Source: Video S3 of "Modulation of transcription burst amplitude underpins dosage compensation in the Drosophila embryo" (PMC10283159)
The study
The authors film transcription of four X-linked genes live in male and female Drosophila embryos, and infer transcriptional bursting parameters in single nuclei to ask how output from the X is adjusted between the sexes.

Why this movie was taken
It is the representative male embryo for the gene giant (gt). The endogenous gt gene carries 24 MS2 loops in its 3' UTR, in one copy. Green is MCP-GFP, which binds the loops in RNA; bright spots in nuclei are nascent transcription sites, brighter with more transcribing polymerase. Magenta is His-RFP, marking nuclei. Single panel, lateral view, maximum intensity projection, 40x objective; the gt analysis concerns the anterior expression domain. Filmed around nuclear cycle 14, one frame per 25 s, about 46 min by the printed clock. Scale bar 20 µm.

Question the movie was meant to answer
Where and when are gt transcription sites active in the embryo, and how does their signal change over time?

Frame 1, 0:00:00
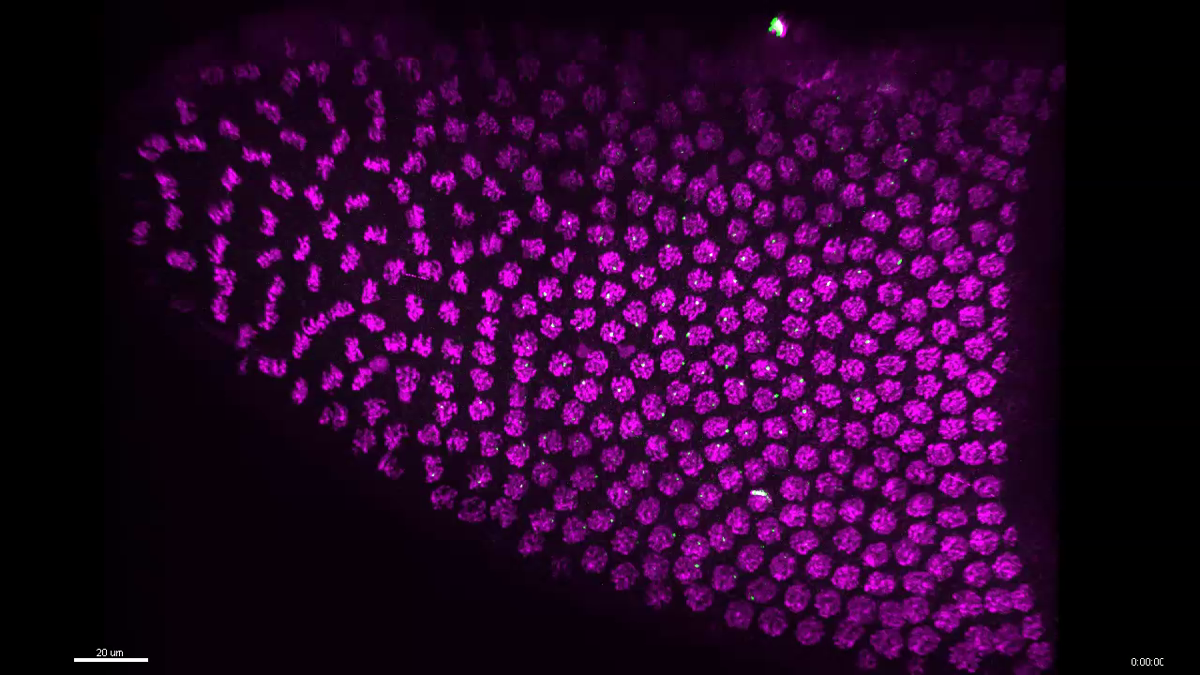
This is a syncytial Drosophila embryo, in which nuclei share one cytoplasm and divide in near-synchronous waves beneath the surface. Maternal gradients, Bicoid above all in the anterior, tell each nucleus its position and switch on gap genes such as *gt*, whose protein is a repressor that helps place the segmentation stripes. RNA polymerases crossing the tagged *gt* carry MS2 loops that gather MCP-GFP, so each spot reports nascent RNA on one X-linked allele. The experiment asks how strongly and how often such a copy fires when it is a male's only one. This embryo's sex is inferred, and one spot per nucleus cannot settle it, because a female carrying a single tagged X would look the same.

The embryo is now entering mitosis, most likely the division ending cycle 13, given the roughly 10 µm spacing of its nuclei. The division wave is moving in from the anterior pole: chromosomes there are already compacted into metaphase-like plates, while nuclei farther back are still round, with the coarse chromatin threads of prophase. Single *gt* spots persist across a broad anterior band of these prophase nuclei, but are largely missing from the plates and from the most posterior nuclei in view. The posterior gap probably reflects patterning. At the pole, mitotic shutdown could hide earlier activity, since condensation normally halts transcription and nascent transcripts are released.

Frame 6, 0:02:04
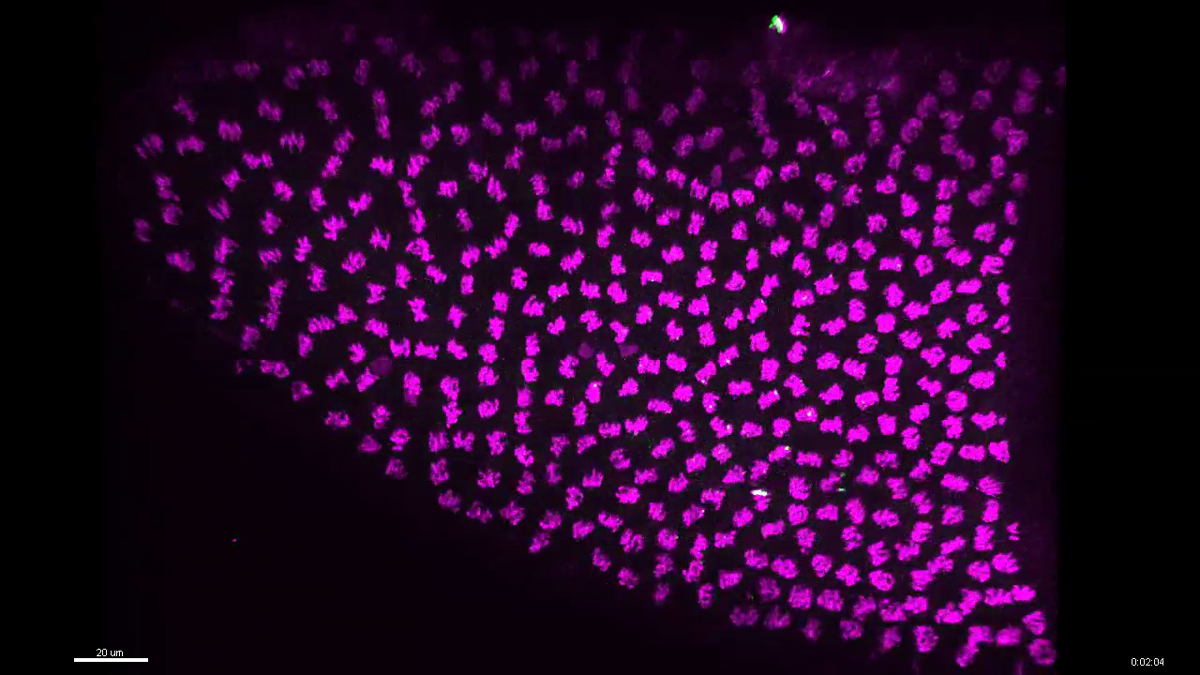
The mitotic wave has now crossed the whole field, and *gt* transcription is shutting down in its wake. Mid-embryo nuclei that were round and threadlike condense into compact plates within about a minute, anterior before posterior, while chromosomes at the pole stay in metaphase-like plates without clear separation. The front covers over 100 µm in under two minutes, too fast for a mitotic activator simply diffusing from the pole. In other work, such waves reflect Cdk1 activation spreading through the shared cytoplasm, and mechanical coupling between nuclei has also been proposed (PMC3813724).

MCP-GFP spots stay on condensing chromatin at first, then thin out sharply after 0:49, in roughly the order that nuclei condense: those at the front of the band go first. About a fifth of the bright ones remain at 2:04, in the middle and rear of the band. This supports mitotic silencing over a patterning change. Probably initiation is blocked while engaged polymerases finish or are released. *gt* is short, so run-off could take only a minute or so, and the movie cannot separate it from premature release.

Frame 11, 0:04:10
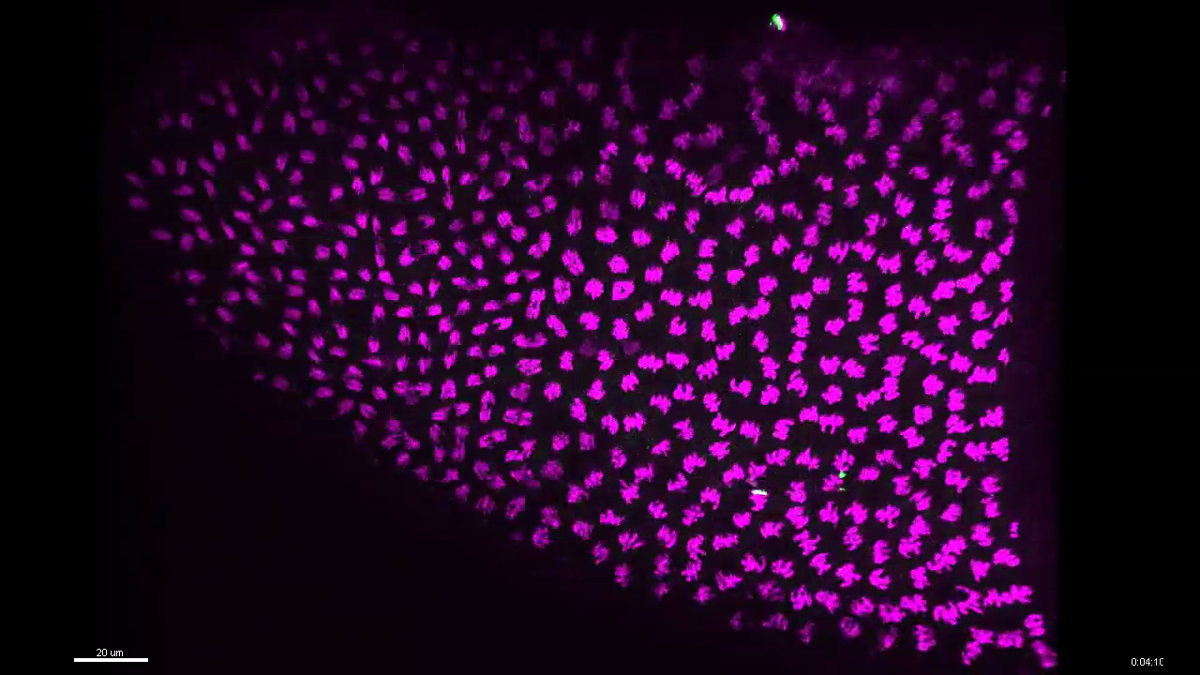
The embryo is now pulling its sister chromatids apart, so anaphase follows the condensation wave out from the anterior pole. Plates at the pole loosen at about 2:55 and have split into paired, smaller chromosome masses by 3:20. The front then advances roughly 30 µm per 25 s, reaching just over 100 µm from the pole by 4:10. Behind it, nuclear density has about doubled; ahead of it, chromosomes still wait in metaphase plates. This pace resembles the condensation front's. In other work, metaphase and anaphase fronts travel at the same speed (PMC3813724), as expected if anaphase is a delayed echo of the mitotic-entry wave: each region spends a similar time in metaphase before APC/C destroys cyclin and securin, freeing separase to cut cohesin.

*gt* is now essentially silent. A few chromosome-associated MCP-GFP spots are still bright at 2:30, nearly all are gone by 2:55, and none reappear on the separating chromatids. The bright specks that persist stay put between nuclei and are probably not transcription sites. Each daughter should inherit one *gt* copy that must restart transcription from scratch.

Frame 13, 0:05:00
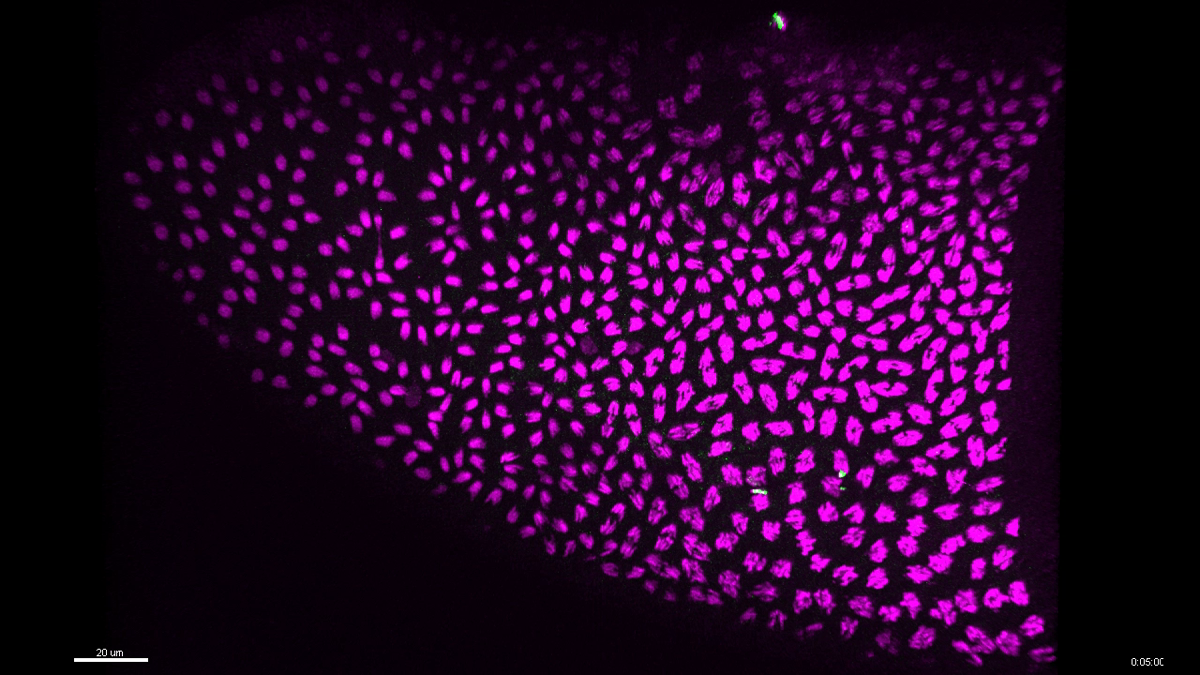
The embryo is finishing chromosome segregation: anaphase now reaches almost the whole field. At the anterior pole, daughter chromosomes have rounded into smooth, compact ovals, probably early telophase. Mid-embryo daughters are fully split, many with forked edges where chromosome arms trail the centromeres being pulled poleward. Farther back, sister sets are just parting, leaving hollow ovals. Pairs separate largely within the plane of the surface, so both daughters stay in the cortical layer.

The front from the anterior pole is not the only one: nuclei at the upper posterior edge also open early, by about 4:35, leaving those along the lower posterior edge last. Mitotic exit probably started from more than one region, which helps explain how over 100 µm of tissue entered anaphase in 50 s. In other embryos, waves can come in from opposite poles in the same cycle (PMC3813724).

One anterior pair remains joined by a thin His-RFP thread, probably a chromatin bridge of unresolved DNA. *gt* shows no clear restart, even in the most advanced nuclei, consistent with chromosomes that are still condensed.

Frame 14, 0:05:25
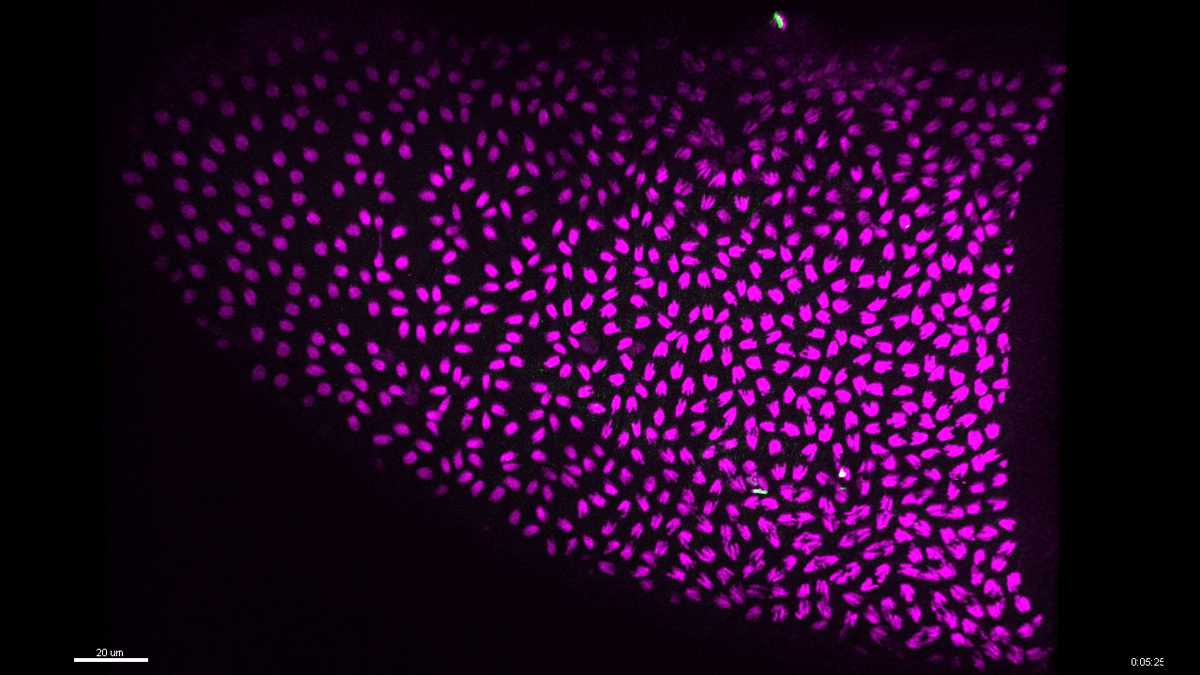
The embryo has now committed its last metaphase nuclei to anaphase. Nuclei along the lower posterior edge, still compact plates at 5:00, have become hollow ovals or parted sister sets within 25 s, about two and a half minutes after plates at the anterior pole began to loosen. Just above them, the hollow ovals have resolved into separate daughters with forked trailing arms. This speed suits the abrupt loss of cohesin, followed by spindle forces that pull centromeres poleward and, in other work, push the poles apart.

Daughters at the anterior pole are rounder and smoother, so telophase is advancing there first, probably with nuclear envelopes reforming. The thread joining one anterior pair persists, fainter and shorter, so the bridge is probably still being resolved.

*gt* remains silent. One bright MCP-GFP speck now overlaps chromatin, but it stayed put while chromosomes moved around it, so it is unlikely to be a restarting allele.

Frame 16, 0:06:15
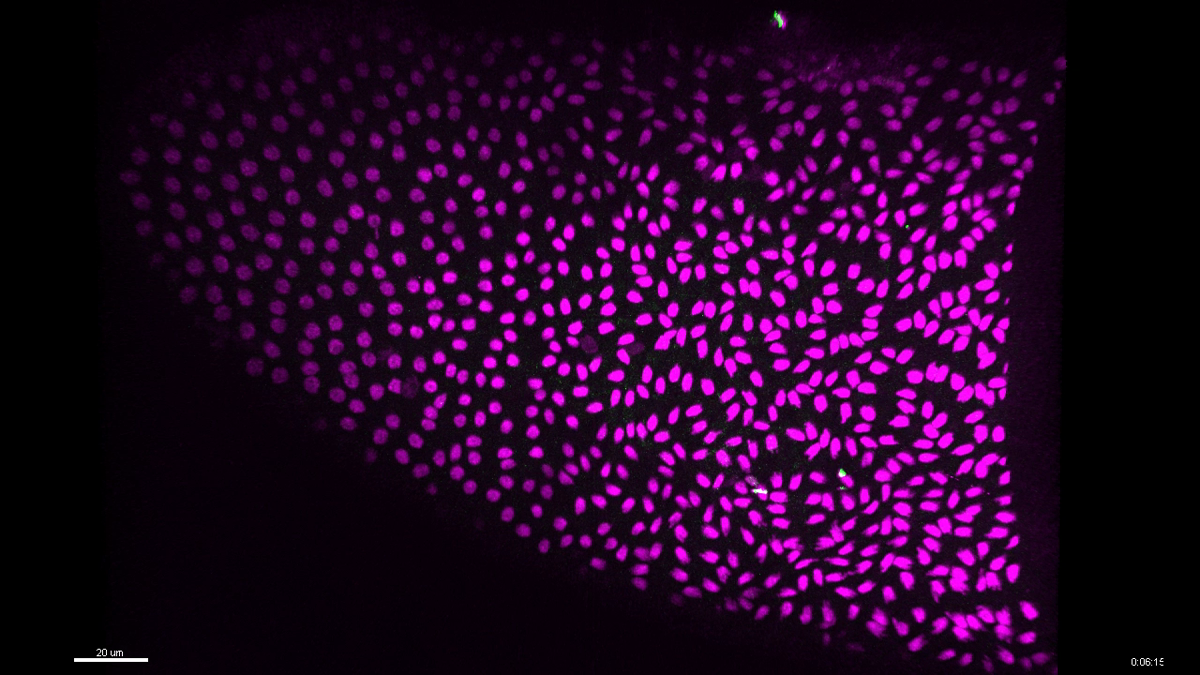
The embryo is moving from anaphase into telophase, with the anterior still ahead. Through mid-embryo and most of the posterior, the forked chromosome arms have been drawn in, leaving smooth, compact ovals by 6:15. Along the lower posterior edge, sister sets that were only parting at 5:25 are now separate, though many still have frayed trailing edges.

Nuclei near the anterior pole have become larger, rounder and fainter in His-RFP, as expected when the same chromatin spreads through a growing volume. They are probably decondensing as new envelopes import protein, after Cdk1 activity has dropped and phosphatases have taken over. Sister pairs there are also harder to pick out because spacing has become more even; in other work, microtubule asters push neighbouring nuclei apart.

The chromatin bridge has shrunk to a faint stub, so it has probably resolved or broken. No convincing *gt* spots appear even in the swelling anterior nuclei, so visible decondensation precedes detectable restart.

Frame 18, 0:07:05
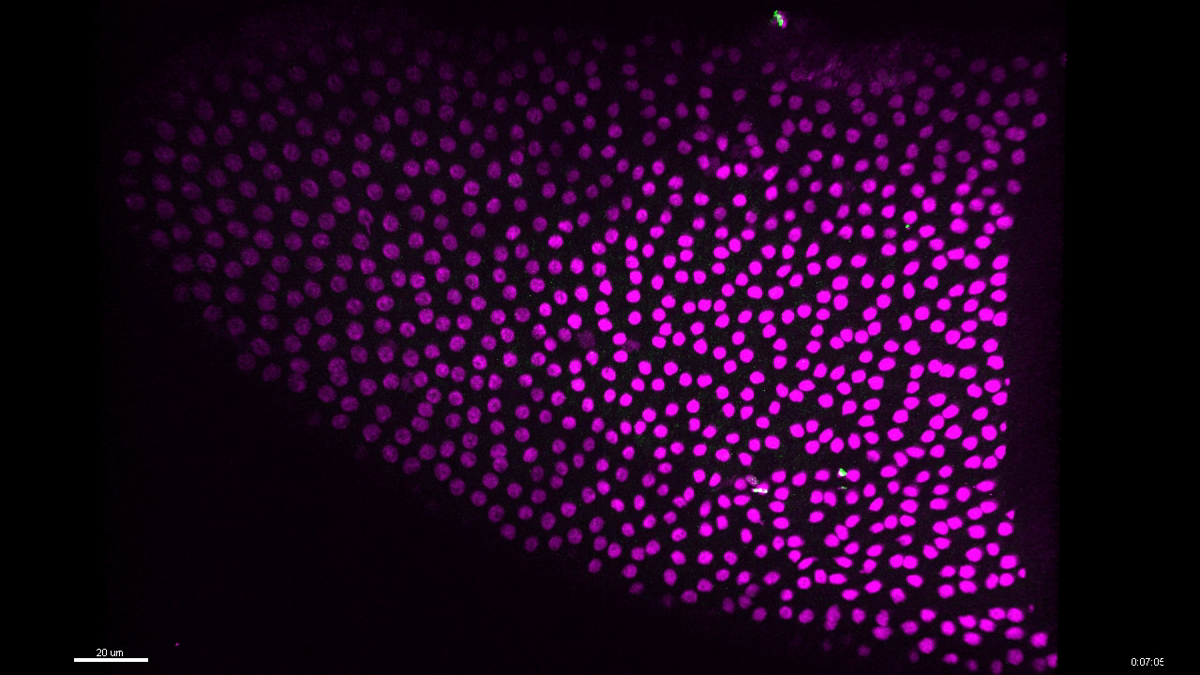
The embryo is leaving mitosis and rebuilding interphase nuclei, now numbering about twice as many. Through mid-embryo and the posterior, the elongated telophase chromosome masses become round within 50 s, and most frayed arms along the lower posterior edge have been drawn in. New envelopes are probably sealing around them and importing protein.

Decondensation follows the order of chromosome separation: anterior nuclei keep enlarging, with dimmer, slightly mottled His-RFP, while central and posterior nuclei stay compact and bright. Nuclei along the upper posterior edge, which split early, are also fading ahead of their central neighbours, supporting more than one starting region for mitotic exit.

Sister pairs are dissolving into a more even array. Known aster and cortical actin forces probably space the nuclei, which matters because each will soon be enclosed as a cell.

*gt* still shows no convincing spots, even in the most expanded anterior nuclei. Import of activators, polymerase recruitment, and transcription to the 3' MS2 loops could all contribute to this delay.

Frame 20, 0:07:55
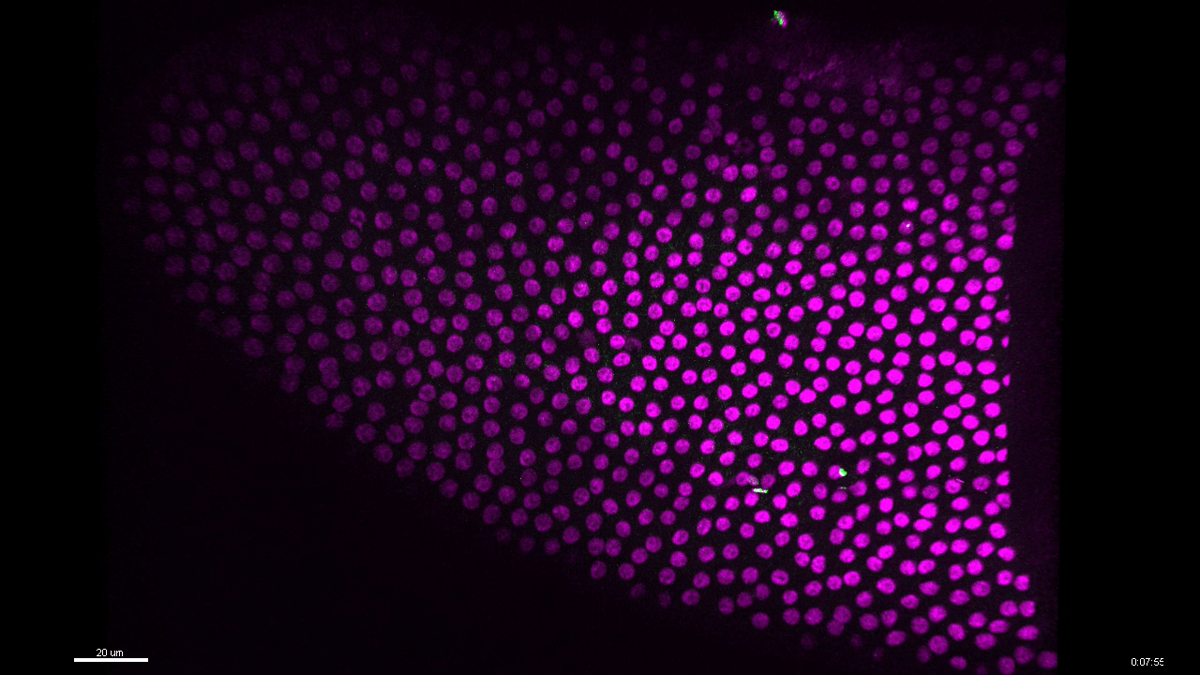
The embryo is spreading nuclear reformation rearward, opening its compact telophase chromatin into interphase nuclei. Mid-embryo nuclei, still dense at 7:05, become rounder, larger and visibly mottled by 7:55, while those along the central posterior edge remain the most compact. His-RFP dims as chromatin fills a larger volume, and small dark gaps appear in many nuclei, possibly chromatin-poor regions or early nucleoli. Import through the new envelopes probably drives this swelling. Nuclei toward the lower margin also look dim and textured, although the embryo's curvature makes brightness there a poor guide to timing.

Posterior nuclei are losing their elongated telophase shapes and the array is becoming more even, with mostly small local shifts.

*gt* remains undetected, even at the anterior pole, more than four minutes after anaphase began there. The MCP-GFP speck now overlapping an upper posterior nucleus was already at that place, so it is probably not a restarting allele. Open chromatin alone is evidently not enough for a detectable signal.

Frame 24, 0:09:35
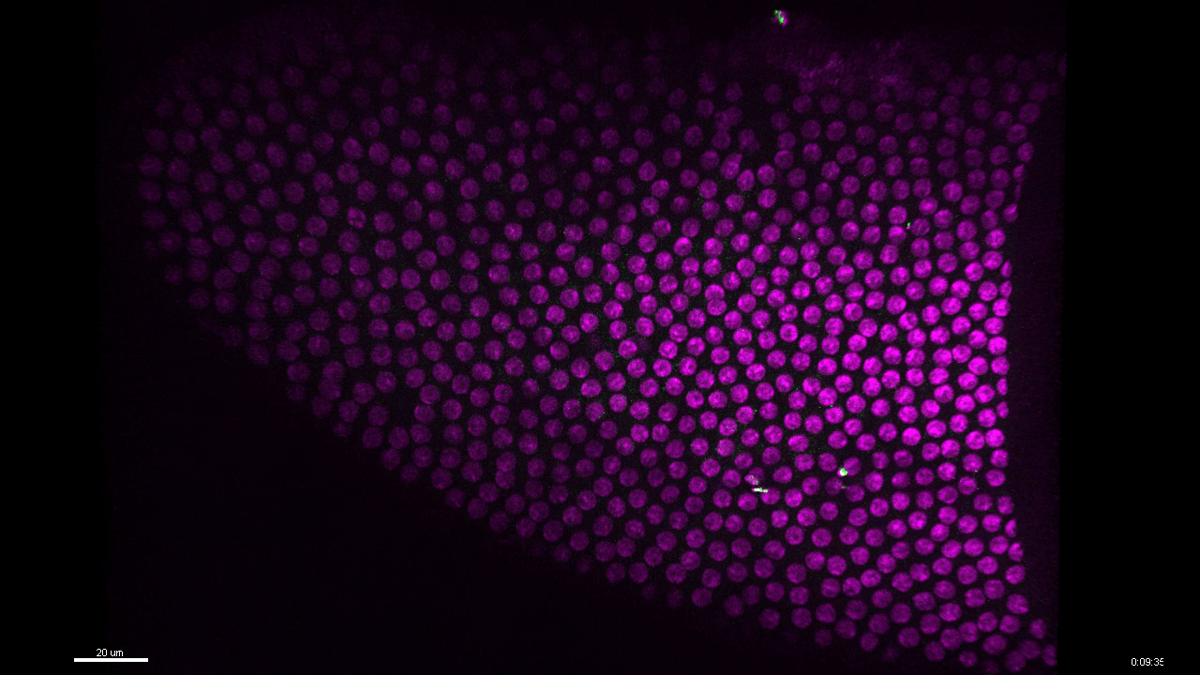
The embryo has now brought the rest of the visible nuclei out of telophase, so the head start of the anterior has largely disappeared. Posterior nuclei, still compact and slightly elongated at 7:55, loosen from mid-embryo rearward. By about 8:45 even those near the central posterior edge are mottled, and by 9:35 they are round and roughly 5 µm across. His-RFP dims as they enlarge, consistent with chromatin spreading through a volume inflated by nuclear import. Bright streaks and patches remain inside them, perhaps heterochromatin or chromatin still unfolding.

*gt* still has no convincing, sustained spots. Two MCP-GFP specks beside a mid-embryo nucleus at 8:45 are gone 25 s later, so they are probably drifting particles. Anterior nuclei have looked open for more than two minutes, and *gt* is short, so polymerase travel to the 3' loops alone is unlikely to explain their silence. Activator binding or slow promoter activation is a likelier limit, though weak transcription could fall below detection.

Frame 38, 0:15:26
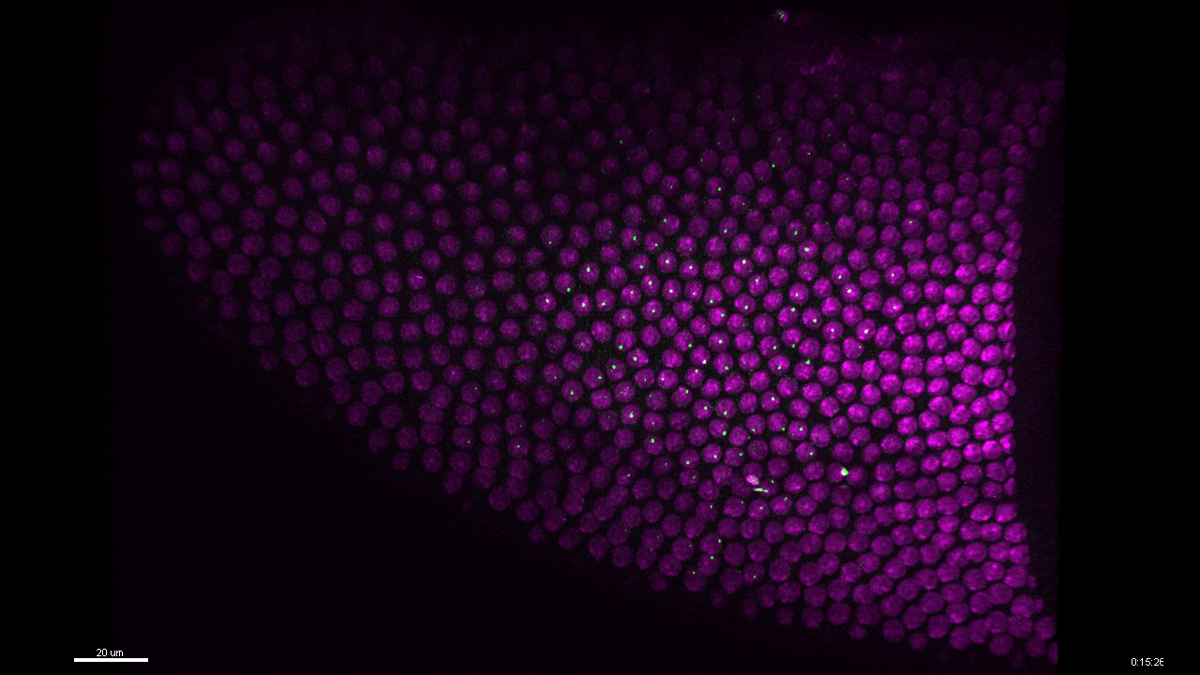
The embryo has restarted *gt*, but only across a middle band of this anterior region. The first few MCP-GFP spots appear inside nuclei at 12:06, roughly seven and a half minutes after those nuclei entered anaphase. About twenty are bright by 12:31 and fifty by 13:21. Firing starts in the front and middle of the band and then fills in rearward and toward the lower margin, so the centre of activity moves back by roughly 15 µm by 15:26. Each active nucleus generally shows one spot, as expected for a single tagged allele. Some neighbours stay dark, so individual promoters probably fire at different times despite similar positional cues.

Nuclei near the pole reformed first yet remain silent. I earlier treated their silence as delayed restart, but local patterning now looks likelier, though curvature may hide weak spots. Nuclei at the posterior edge are silent too. In other work, Bicoid rapidly drives *gt* transcription (PMC9019726), and mutual repression with Krüppel probably helps set the rear limit.

Nuclei stop swelling just before this restart: they grow from about 5.1 µm at 9:35 to 5.4 µm by 11:40 and then hold that size. Import of regulators has thus probably had time to refill them, but growth itself does not accompany firing.

